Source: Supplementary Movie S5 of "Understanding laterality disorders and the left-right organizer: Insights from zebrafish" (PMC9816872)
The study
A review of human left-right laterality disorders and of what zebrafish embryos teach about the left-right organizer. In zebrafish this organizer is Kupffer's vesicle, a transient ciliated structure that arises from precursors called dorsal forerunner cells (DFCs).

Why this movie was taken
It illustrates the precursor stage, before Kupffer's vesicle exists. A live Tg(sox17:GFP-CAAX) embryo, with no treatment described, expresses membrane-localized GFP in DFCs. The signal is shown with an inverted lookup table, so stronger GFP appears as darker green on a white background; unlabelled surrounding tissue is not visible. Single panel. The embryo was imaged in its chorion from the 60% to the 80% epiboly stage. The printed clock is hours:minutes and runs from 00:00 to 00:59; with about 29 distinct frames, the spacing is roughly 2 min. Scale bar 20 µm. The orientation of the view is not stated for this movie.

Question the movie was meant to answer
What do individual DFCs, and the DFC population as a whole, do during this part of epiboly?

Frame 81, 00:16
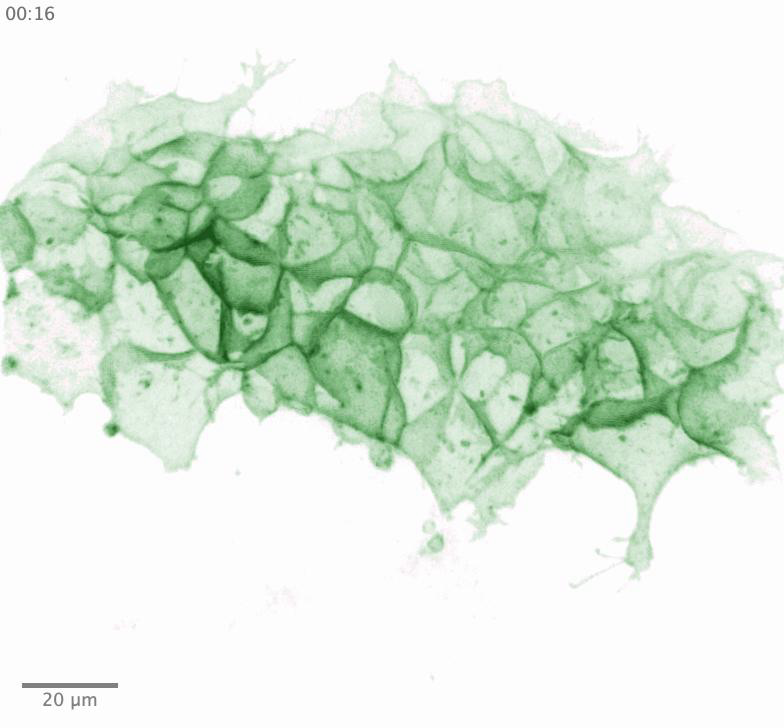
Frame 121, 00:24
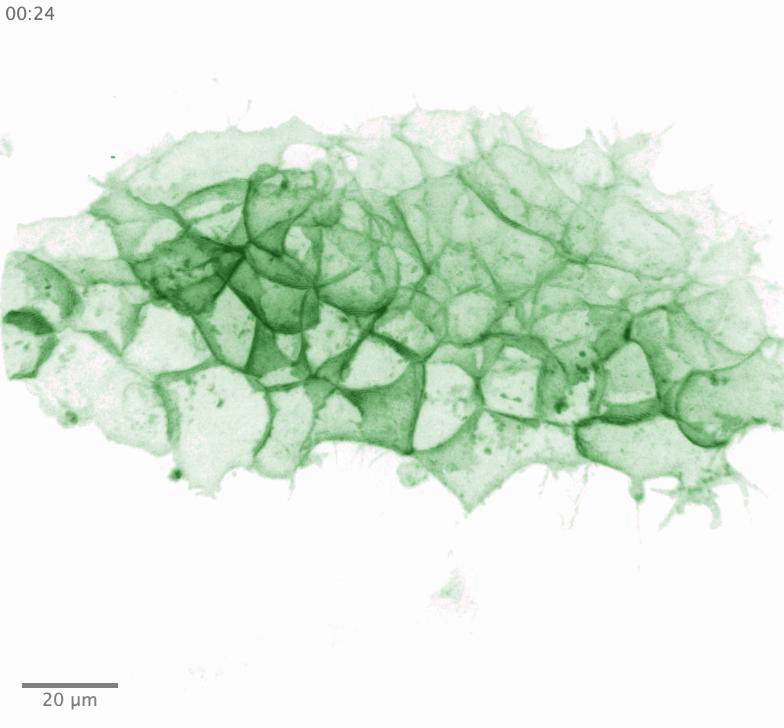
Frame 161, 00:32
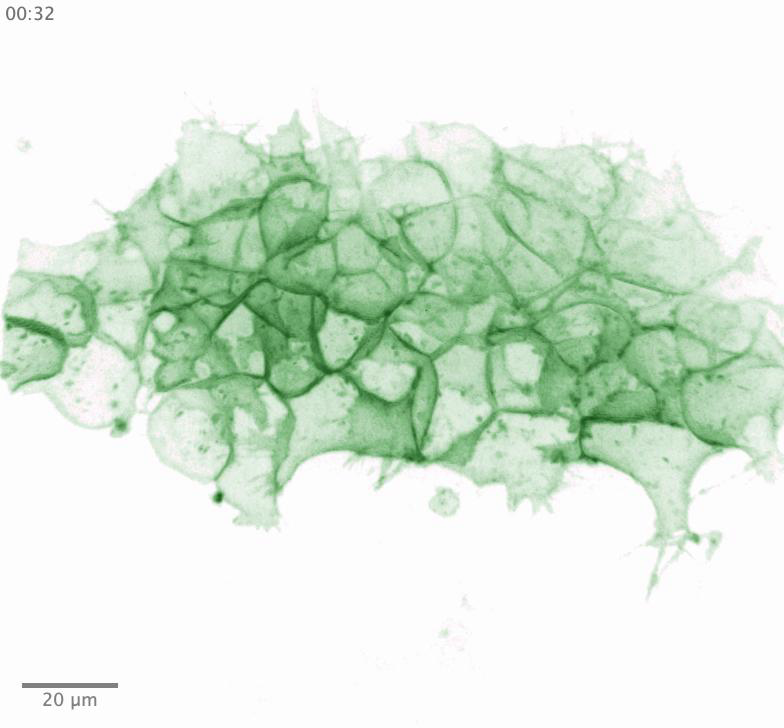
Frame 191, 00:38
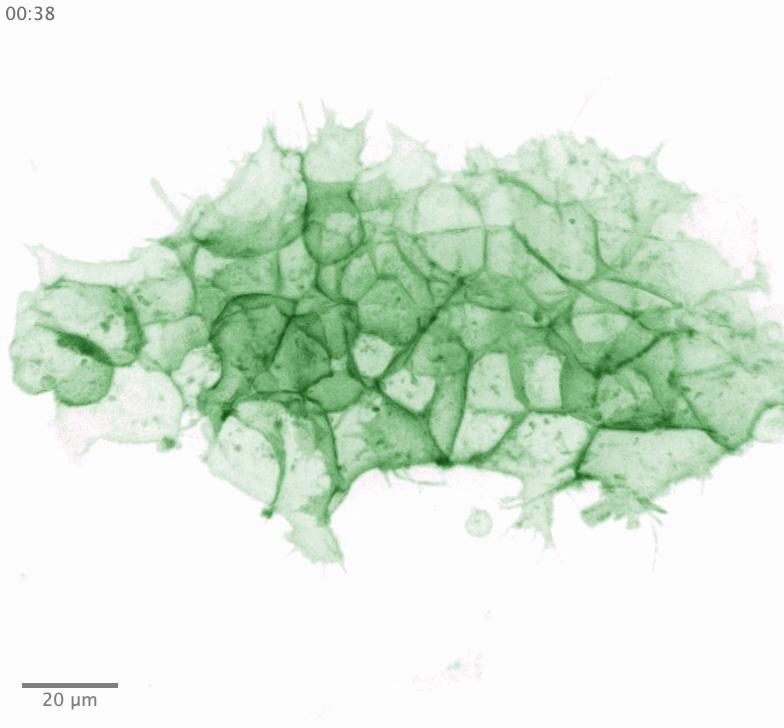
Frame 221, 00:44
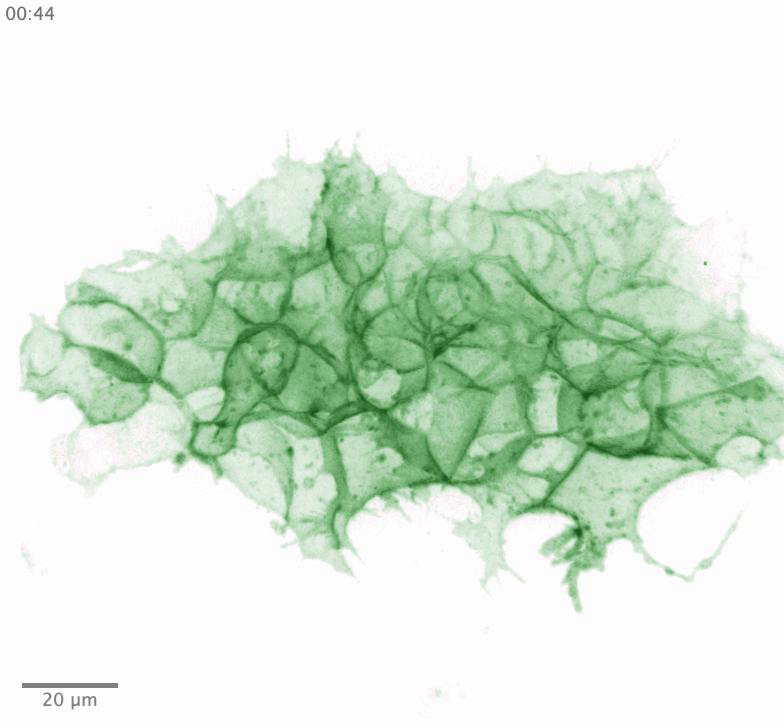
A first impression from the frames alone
The released fragment outruns the cluster, a possible readout of slippage between DFCs and their substrate. Seen: the fragment moves forward by very roughly 1 µm per minute after release, while the cluster borders gain about 25-30 µm in the whole hour. Established: DFCs are towed by apical attachments to spreading extra-embryonic tissue. Inference: if the fragment rides that tissue, the DFC group lags behind it, so the few remaining attachments drag a resisting group or slip. The widening gap would then estimate towing efficiency without a tissue label.

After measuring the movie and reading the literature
Shed membrane scrap temporarily outruns its cell cluster
In one zebrafish embryo, one scrap of membrane at the front of the left-right organizer precursor cells moved forward about twice as fast as the cells for some 20 minutes and then stopped gaining, but other scraps nearby did not clearly do the same, so it cannot be used to measure how well the cells are being towed.

The test that would decide this, enveloping-layer motion in the same embryo, cannot be run, because only forerunner membranes are labelled. The best substitute, asking whether other debris shares the fragment's speed, came out mostly against the proposed reading.

Dorsal forerunner cells are partly towed vegetally through apical attachments to extra-embryonic tissue. The first reader saw a shed fragment run ahead of the cluster and read the gap as slippage.

The differential motion is real for one fragment in one embryo. It is already a distinct clump at a cell's tip in frame 1, hangs on a neck, and is free by frames 81-91. From 16 to 45 min it moves at 1.15 µm/min against 0.48 µm/min for the cluster interior, an excess of about 17-18 µm (bootstrap 8-27). Drift, rotation and the cluster's own strain do not explain this. Cluster borders move 33-35 µm in the hour.

The gain is temporary. It is complete by about 38 min; from 38 to 45 min fragment and cluster match (0.90 and 0.93), and afterwards the cluster is faster. The late stall may be an imaging limit. The gap grows while the cluster front is nearly stationary (0.08-0.16 µm/min) and stops growing when the front recovers (0.79).

Before release the fragment was also faster than the cluster (1.08 against 0.65), which suits something already held by a moving surface. But it was slower just before release (0.88 ± 0.15) than just after (1.19 ± 0.16); the errors overlap, so constancy is not proven.

Of three debris items followed reliably, only this one clearly outruns. A patch already ahead gained 3.5 µm in 22 min; a vesicle shed from the same front lost 5.1 µm over 26-53 min. A fourth, of uncertain identity, gained 8.3 µm. An attached cell foot did not move at the fragment's speed either. The gap therefore cannot calibrate towing.

I favour a remnant held on another layer, perhaps the enveloping layer, with the cluster front slowing (0.45). Another surface or fluid drift is close behind (0.3). The layer, the attachment and the slippage are all untested.

The source review does not report the fragment and says forerunners mirror the enveloping layer. Pulgar et al. (PMC8460252) already show tension on attachments, detached cells left by their apical spot, and labelled speed curves with uncoupling near 80% epiboly. What remains new is one unlabelled example. Three other movies opened are later stages and cannot test it.

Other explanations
1. Another moving surface (yolk membrane), or drift in interstitial fluid: about 0.3. FOR: three debris items show three different motions relative to the cluster (+17.1, +3.5 and -5.1 µm, over different windows). AGAINST: F1 keeps a fairly steady course for 45 min and is not jittering freely.

2. Local slowing of the cluster front as the sole cause: about 0.2. FOR: front-third flow falls from 0.52 µm/min (0-8 min) to 0.16 and 0.08 (16-24, 24-38 min), then recovers to 0.79 (38-45 min), just when the gap stops widening. AGAINST: F1 was faster than the cluster before that slowing. It is probably a contributor in any account.

3. Projection, rotation or drift artefact: about 0.05. FOR: shared x jitter and the late stall near the field edge. AGAINST: rigid motion leaves an 18 µm excess; foreshortening toward the lower edge would slow F1 (inference).

4. Autonomous motility: under 0.03; a fading round speck with no protrusion seen.

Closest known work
NEAREST: PMC8460252 (Pulgar et al. 2021, opened in sections). Same: apical attachments drag DFCs and are under vegetal tension; a DFC that detaches loses directed motion and its distance to the lost apical actin spot is marked (Fig. 5E); DFC cluster, EVL margin and YSL ring speeds are plotted together (Fig. 6F) with uncoupling around 80% epiboly and attached and detached cells counted. That already covers, with labels, most of the check the first reader proposes. Different: before uncoupling they report tight DFC-EVL matching (r = 0.976, Fig. 3G), and in the parts read they do not follow a shed fragment. Left as new: only one unlabelled fragment used as a possible tracer.

PMC4958335 (Eph/ephrin in DFCs, opened by keyword): DFC protrusions and retraction at neighbours; no fragment tracking in passages read.

PMC5364273 (surface expansion and tissue spreading; search opening only).

Migrasomes (Jiang 2019 via the source review; PMC10165304 and PMC9023195 by search only, a check, not opened): form at the trailing side; F1 is at the leading side.

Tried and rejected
Rigid drift plus rotation, and extrapolated cluster strain: neither reproduces F1.
Unchanged speed through release, as evidence of anchorage: retested by window and with a second edge measure; compatible but not proven, so weakened.
All debris ahead of the front moves together: rejected.
Attached right-hand cell foot as a positive control for a surface-riding anchor: after elongating, its tip barely advances and it retracts by frame 121, so it does not show F1's speed (by eye). This also counts against a uniformly fast substrate.
First V2 tracker locked onto the cluster and was discarded for template matching seeded by eye.
G1 gained 8.3 µm over 12-30 min, in favour of a fast layer, but its identity between frames is uncertain.

